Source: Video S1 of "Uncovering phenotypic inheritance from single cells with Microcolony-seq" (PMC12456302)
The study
The authors pick very small colonies, each founded by a single bacterium, and combine RNA sequencing, genome sequencing and phenotypic tests on them to look for differences between bacteria of one population. One organism used is enteropathogenic E. coli (EPEC), previously reported to form two colony types, here called Vir (virulent) and Avir (avirulent).

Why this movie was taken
It compares bacteria of the two states on ordinary and salty medium. The strain carries a GFP reporter for the per virulence operon (listed as EPEC ΔperA, perABC-GFP; the main text calls it otherwise identical to the wild type). Green (GFP-ON) marks the Vir state; bacteria without green (GFP-OFF) are Avir. Phase contrast (grey) is merged with GFP. Left panel, "Regular LB": standard LB agar (0.05 M NaCl). Right panel, "High salt": LB agar with 0.7 M NaCl. Bacteria are on agar pads at 37 °C, imaged by time-lapse with a 100x objective. Frame interval and total duration are not stated. Scale bar 10 µm.

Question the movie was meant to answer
How do GFP-ON and GFP-OFF bacteria behave over time on standard and on high-salt medium?

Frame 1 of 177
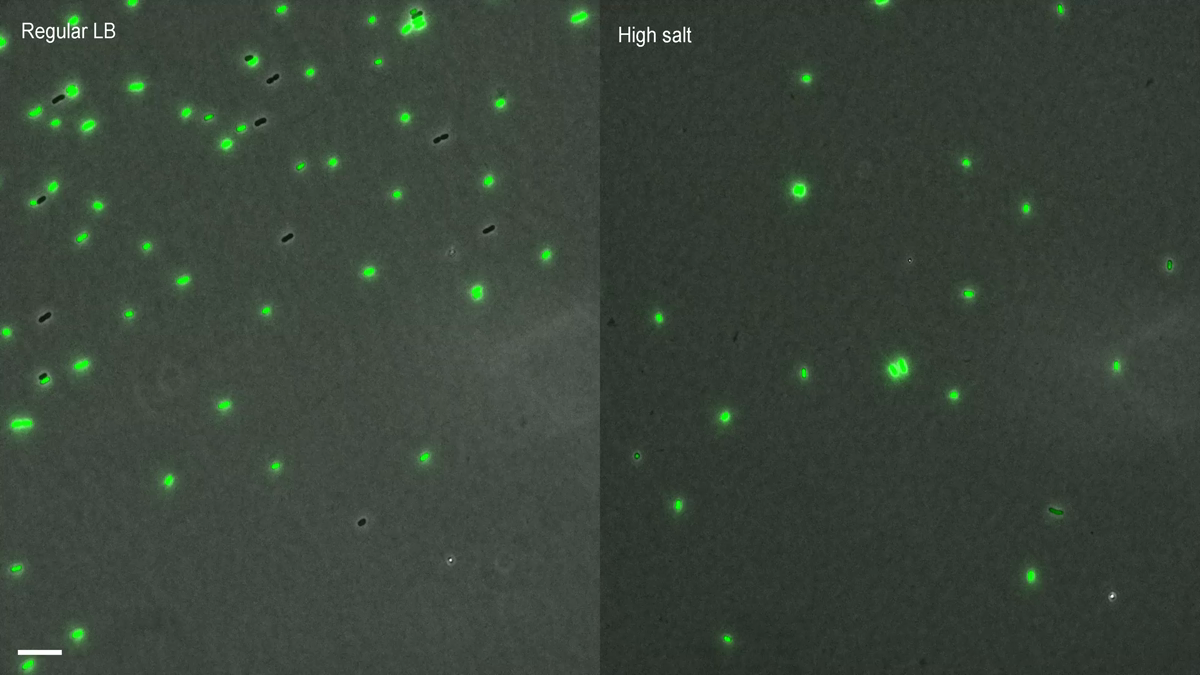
These enteropathogenic *E. coli* are genetically alike but occupy two states, which the per reporter separates. In EPEC, PerA activates its own operon as well as the bundle-forming pilus genes, and PerC feeds into the type III secretion genes through Ler [PMC8058060]. In earlier work PerA and PerB together produced two growth states on plates, and the slower, virulent one was inherited for tens of generations [PMC5295817], so keeping both types may hedge against changing conditions. The movie asks whether salt shifts that balance: 0.7 M NaCl draws water out of cells, lowers turgor and makes them accumulate potassium and compatible solutes before they can expand.

At the start, most bacteria on regular LB are Vir, shining with GFP as mostly short, isolated cells. About ten are Avir, dark rods with no signal above the agar, and several are pinched at mid-cell, so they are probably about to divide. Glare around the brightest Vir cells hides their true outline. The high-salt field holds fewer bacteria, and all that can be read carry GFP. Three are dim, one of them a bent rod, but each is well above the Avir level on LB, so this field contains no clear Avir founder. No microcolonies have formed, and one frame cannot reveal growth rates.

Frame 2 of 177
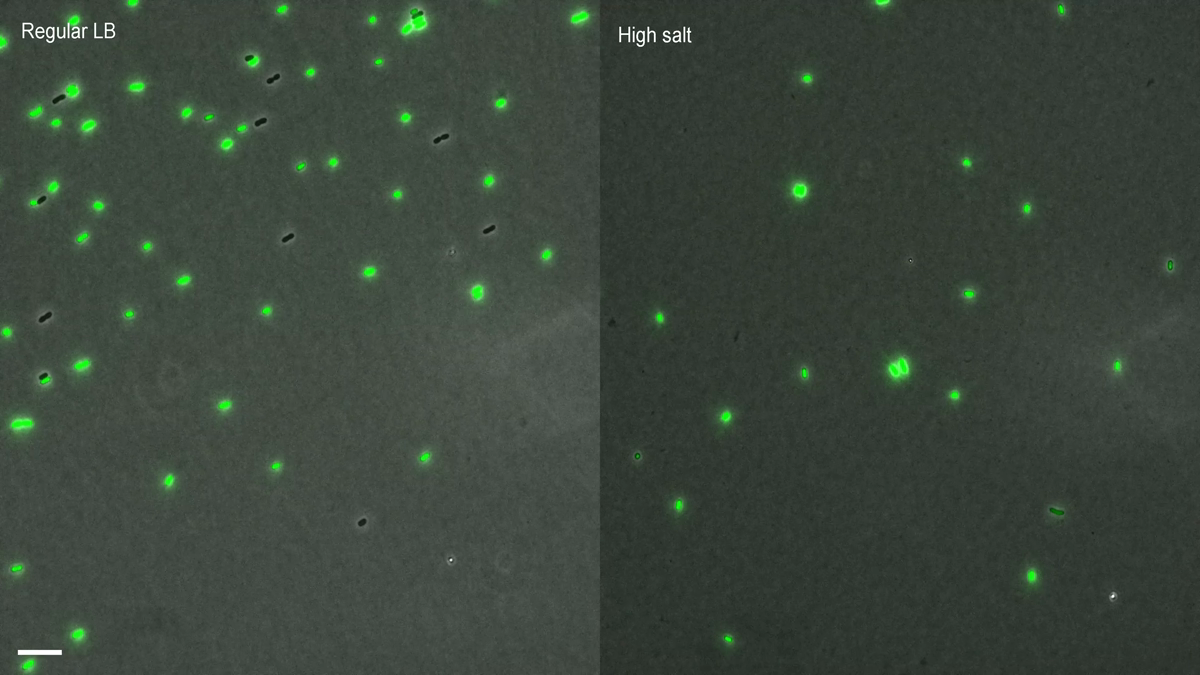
Neither population changes state or divides visibly over this single step. On regular LB, the Vir cells keep their reporter signal and the Avir rods stay dark, including the Avir cell lying against a Vir neighbour. Rods pinched at mid-cell have not separated, and any elongation is too small to tell from focus variation, so the interval is probably short relative to a division cycle.

Steady GFP says little yet about per promoter activity: GFP is usually stable in *E. coli* and lost mainly by dilution as cells grow, so a cell that had just switched off would still shine. On high salt, the bacteria neither shrink further nor expand visibly. In other *E. coli* studies, water loss after a salt upshift takes seconds, so that phase was probably over before imaging began, leaving the slower recovery of turgor and growth to watch for.

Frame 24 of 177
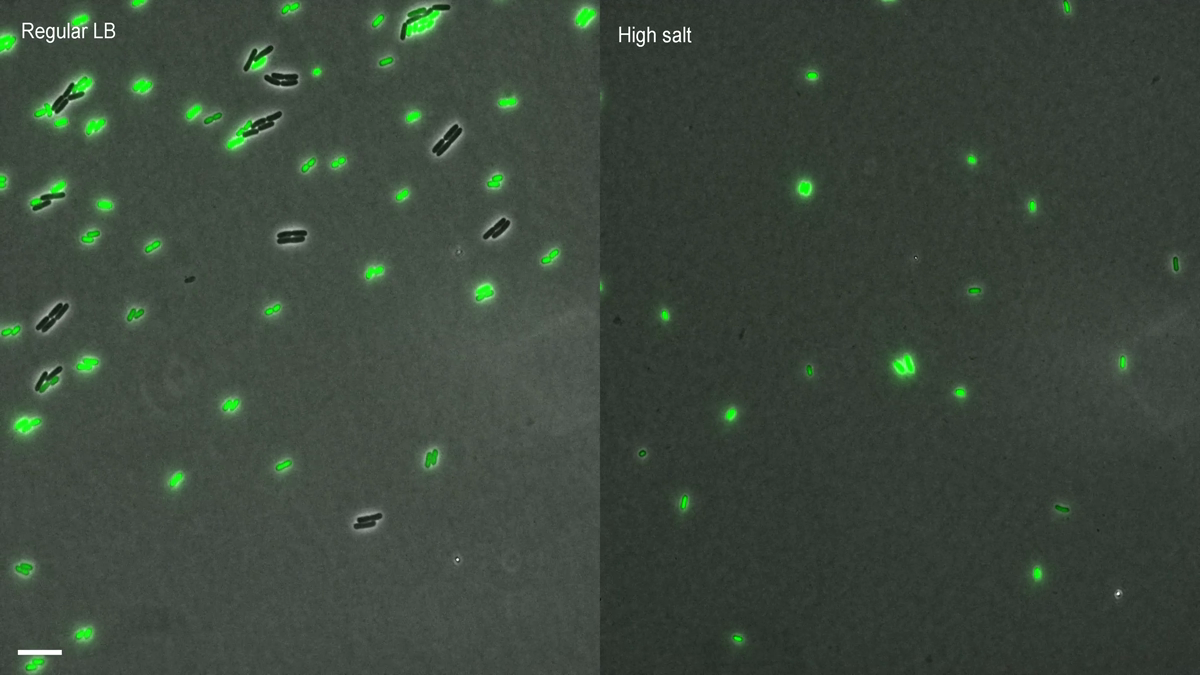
On regular LB both states have resumed growth, but Avir bacteria are expanding faster. Pinched Avir rods completed division, their daughters slid side by side, and each then lengthened well beyond its starting size; some are pinching again, and the clearest lineages now cover about five times their first area. Many Vir cells have only now become pairs of short daughters. A growth cost of virulence expression would fit, but a longer lag or different starting physiology would too. Vir daughters retain GFP, and their shrinking glare fits dilution by growth rather than switching off.

One isolated Vir cell lost its entire signal within a single step and remains a small, dim, non-growing rod. That is too sudden for dilution, so its envelope probably failed and GFP leaked out; it should not be counted as a new Avir cell.

On high salt no division is evident, but elongation has begun. The dim founder at the field's edge has lengthened by roughly 40%, and its GFP has thinned while its total signal stayed level, as dilution without replacement would do. A few Vir cells look dimmer without growing; where the drop came in one step, focus is the likelier cause. Osmotic adjustment probably still delays most cells.

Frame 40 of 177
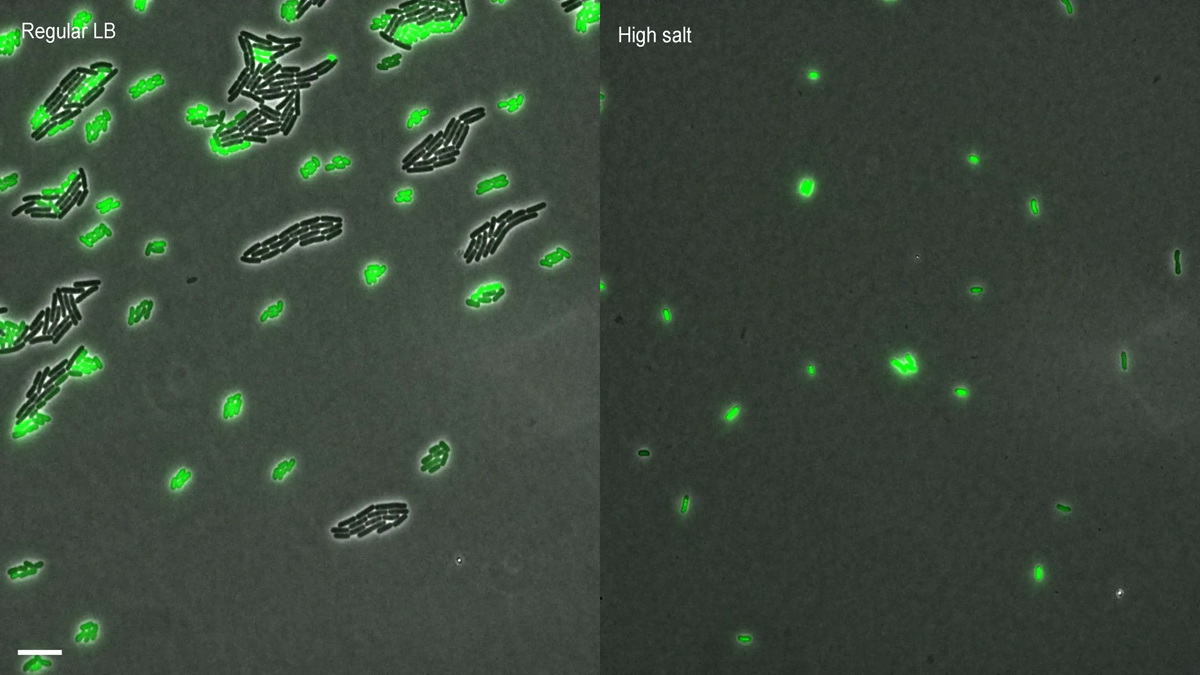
On regular LB the Avir lineages are pulling ahead. Isolated Avir pairs have grown into microcolonies of roughly ten to fifteen long rods, while most isolated Vir pairs have reached only about four shorter cells. Because the gap widened after Vir cells had begun dividing, delayed first division alone no longer explains it well; slower Vir growth is likely, though this cannot show that per expression is the cause.

Both states are largely inherited: isolated Avir colonies stay dark and nearly all Vir descendants keep GFP. Some Vir lineages are dimmer. One isolated founder that began fully bright has fallen well below its neighbours while making more and longer cells than they have; faster dilution could produce this, with or without reduced per transcription, so it is not yet a switch. The small cell that lost its signal still has not grown, supporting its death.

On high salt, the faint rod at the field's edge has more than doubled its starting length and narrowed at mid-cell, suggesting preparation for division. Its total GFP has not risen, so it is spreading old reporter through new volume. Several others are slightly longer or dimmer, but none has formed a microcolony, so osmotic stress is still holding growth back.

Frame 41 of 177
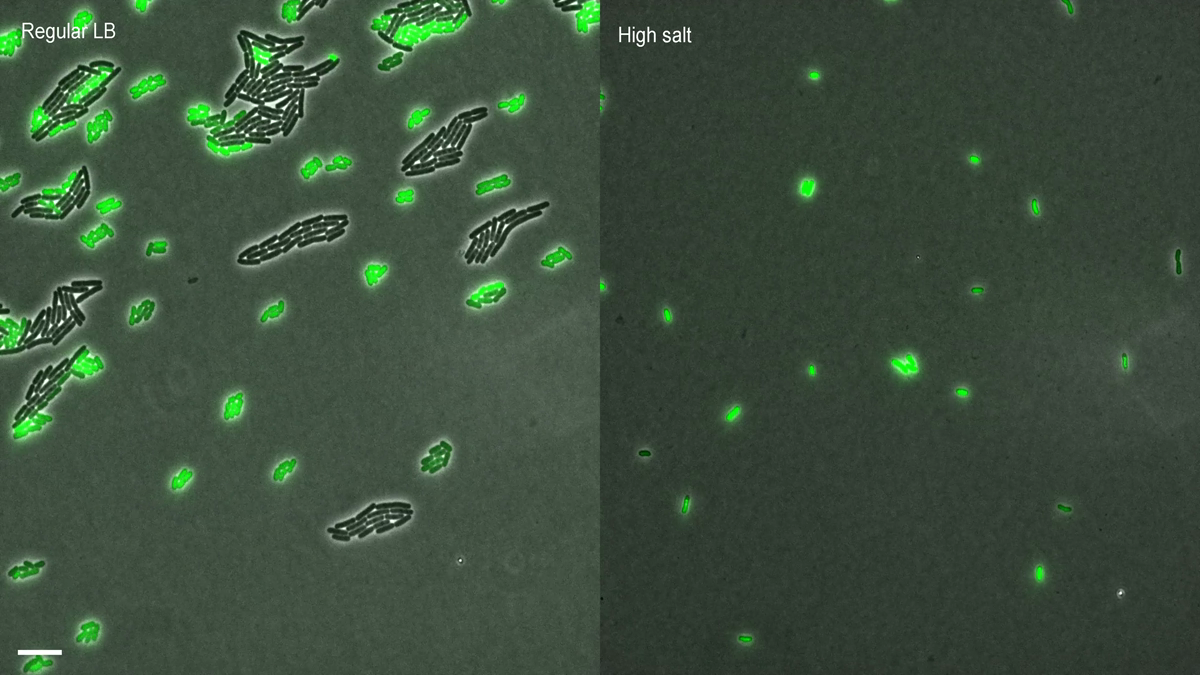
Avir bacteria on regular LB keep expanding quickly enough to register in a single step, while Vir clusters barely change. The best-isolated Avir microcolonies each gain very roughly a tenth, pushing outward at both ends. That is what rods elongating throughout a colony should produce, because each cell's extension adds to that of its neighbours along the chain, though slight sliding could exaggerate the gain. Isolated Vir clusters gain little that exceeds focus variation, which agrees with slower growth, but one step is too short to measure their rate.

No lineage changes state. A faint reporter haze appears at once over both fields, including empty agar, so it is a change in the imaging and not induction in the Avir cells. Isolated Avir colonies stay dark apart from that haze, and the dimmer Vir descendants among Avir rods keep detectable GFP, so dilution remains a sufficient explanation. The cell that lost its signal still does not grow.

On high salt, the pinched rod has not separated and no other cell clearly divides, so growth there remains strongly delayed.

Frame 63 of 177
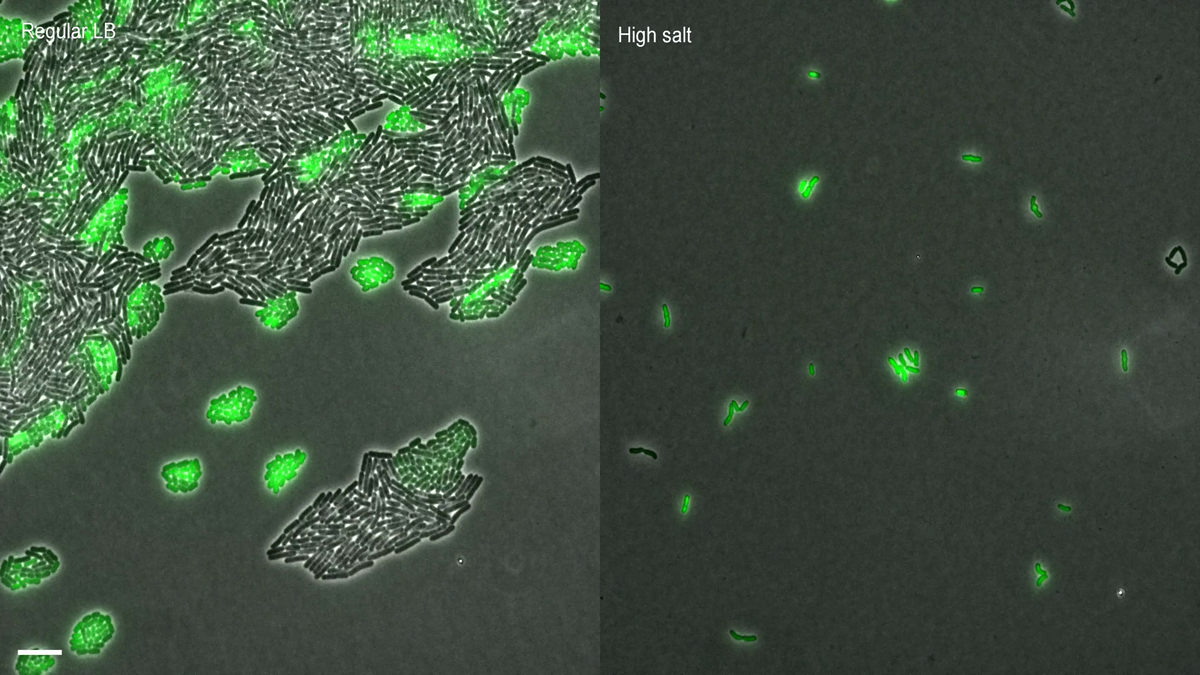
On regular LB, Avir growth now dominates the surface: its microcolonies have multiplied, merged and hemmed in Vir clusters. The best-isolated Avir colony gained roughly sixfold in area, versus three- to fourfold for nearby bright Vir colonies. This strengthens the case for slower Vir growth.

Vir colonies remain bright through further divisions, and their total GFP rises almost as fast as their area, so per expression is continuing. The dimmer GFP-positive lineage, whose founder began bright, expanded about as much as its Avir neighbour before joining it. Its total signal also rises, so it still makes reporter, at a lower level; it has not become GFP-OFF, but lower output and faster growth go together.

On high salt, divisions have begun. The pinched rod separated soon after this interval opened and its descendants now form a small ring; another dim founder has lengthened, bent and begun to divide. Both started with weak GFP, and thinning it through new volume has made them nearly dark, so they are not Avir founders. Several Vir cells have elongated or formed angled pairs, and the central pair has divided into several rods. Cells that grow are dimming while an isolated non-growing cell holds its signal, which points to dilution rather than bleaching as turgor and growth recover.

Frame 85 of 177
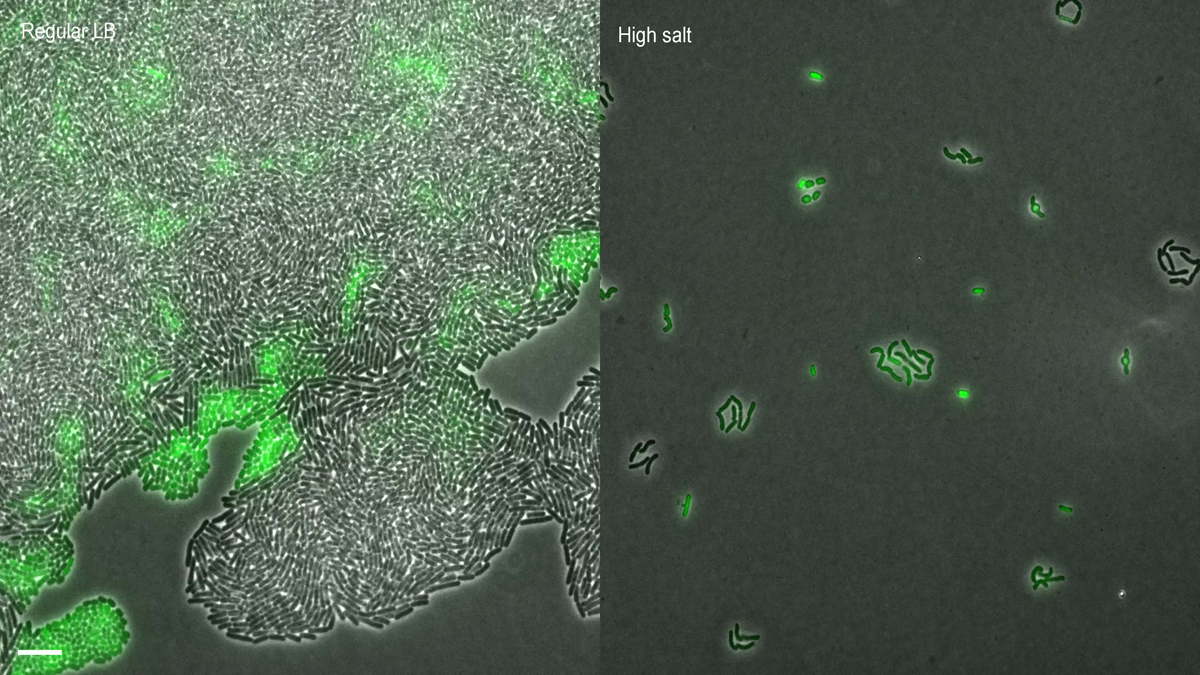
On regular LB, the Avir lineages have fused into a nearly continuous sheet that traps and shears the Vir colonies into wedges. Before contact, isolated Vir colonies roughly doubled and stayed bright while their total GFP kept rising, so per expression persists there; the mixed Avir colony gained about two and a half times, so the growth gap looks narrower now. Sheet-edge Avir cells remain long rods, while interior cells appear finely packed, perhaps because they are shortening or tilting upright. Vir patches within the sheet blur and dim, which stacking, defocus or mixing could explain without switching.

On high salt, growth and GFP loss go together. Several Vir cells form small chains or loops of curved rods, some almost dark after only a few divisions. Their total GFP stays level or falls slightly as they grow, so old reporter is being shared out with little replacement, unlike on regular LB. Salt has probably reduced per output, though impaired protein production in general would look similar. The descendants of dim founders keep dividing, their ring enlarging.

Other Vir cells fail after starting. Two that had elongated bulge into a sphere at mid-cell instead of dividing, as a locally weakened wall would allow. A bright pair has divided into about five short, rounding cells, and a few undivided cells stay bright.

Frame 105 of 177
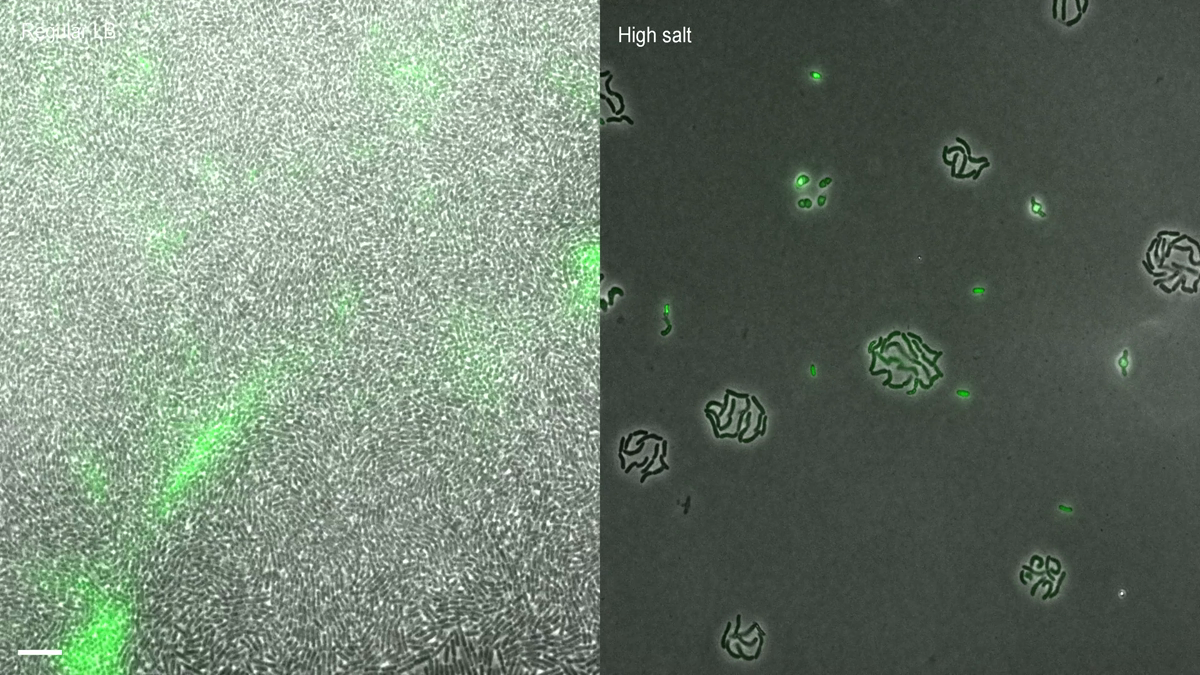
On regular LB, the bacteria have run out of open surface. Expanding Avir sheets closed the last large gap, first pressing neighbouring Vir colonies together, then squeezing them into a narrow lens. Vir cells still shine there, so confinement has not visibly switched them off. The later dimming accompanies a brighter, grainier cell texture, probably from stacking and defocus, so GFP can no longer be read cell by cell.

On high salt, the growing lineages continue dividing into rings and loops of curved rods, most of them gaining two- to threefold in area. Those derived from Vir cells are now faint or nearly dark, supporting GFP loss during growth; the largest still holds weak signal, so loss is gradual and uneven. In one Vir chain that is no longer growing, a cell keeps a small, bright, compacted core while its curved neighbour darkens, which looks like damage rather than switching.

One Vir cell that had elongated but not multiplied lost its entire signal in one step, leaving a shrunken dark remnant, so it probably lysed. The arrested cell beside the central colony only dims partly, and it has dimmed and recovered before, so focus or tilt is more likely than leakage. The group founded by the bright pair has become rounded, paired outlines.

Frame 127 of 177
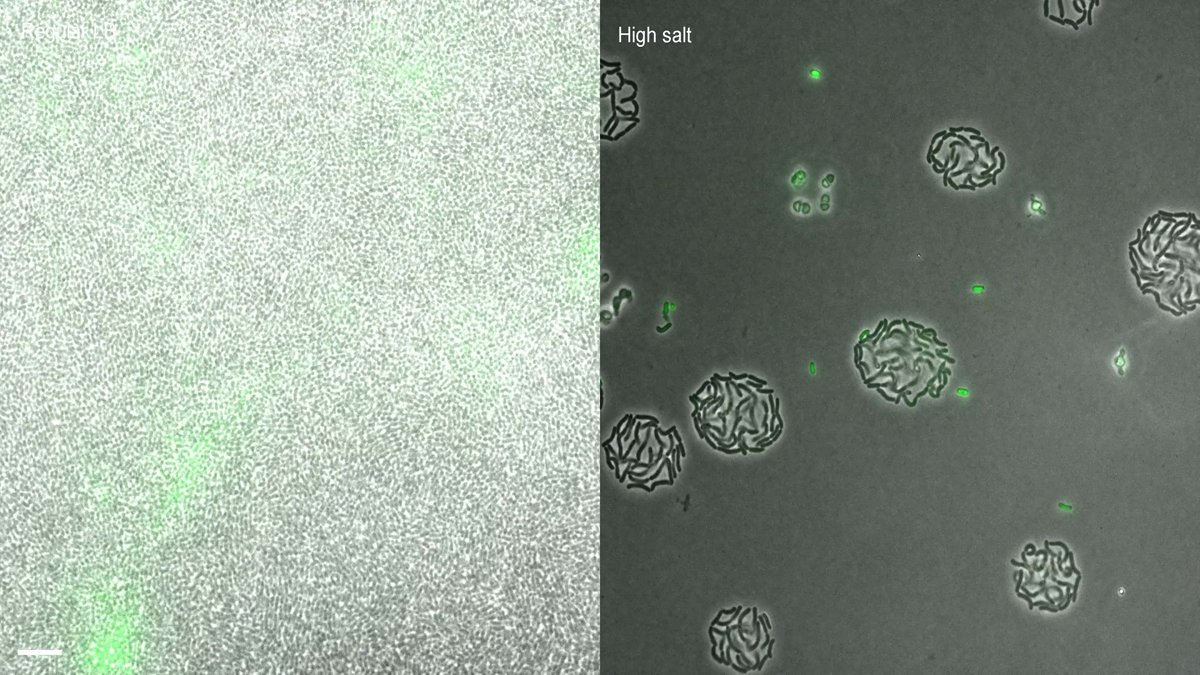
On high salt, the established microcolonies are now growing steadily, while the bright Vir cells that never started remain arrested. The dark colonies gained about 2.2- to 2.6-fold in area as curved rods filled their open loops and formed loose discs. Growth is still slow: the best-isolated Avir colony on regular LB gained about sixfold over a similar number of frames, assuming equal frame timing. The central Vir-derived colony gained about 1.8-fold while its residual GFP faded further, consistent with dilution and little new per expression. A brighter cell on its outer edge belongs to the lineage but has looked hollow for some time, so it has probably stopped growing and simply not diluted its GFP.

Isolated bright Vir cells show no clear growth. The group founded by the bright pair, which had divided earlier, no longer multiplies; its rounded, paired cells turn paler, which suggests leakage or declining viability added to their earlier dilution. At the field's edge another lineage that had divided and curved swells into rounded, pale cells. High salt thus leaves three fates: dividing while darkening, staying bright and arrested, or starting and then failing.

On regular LB, the confluent lawn gives no clear evidence of switching: Vir patches keep their places, and rising phase brightness, shared in part by empty agar in the other field, obscures their GFP.

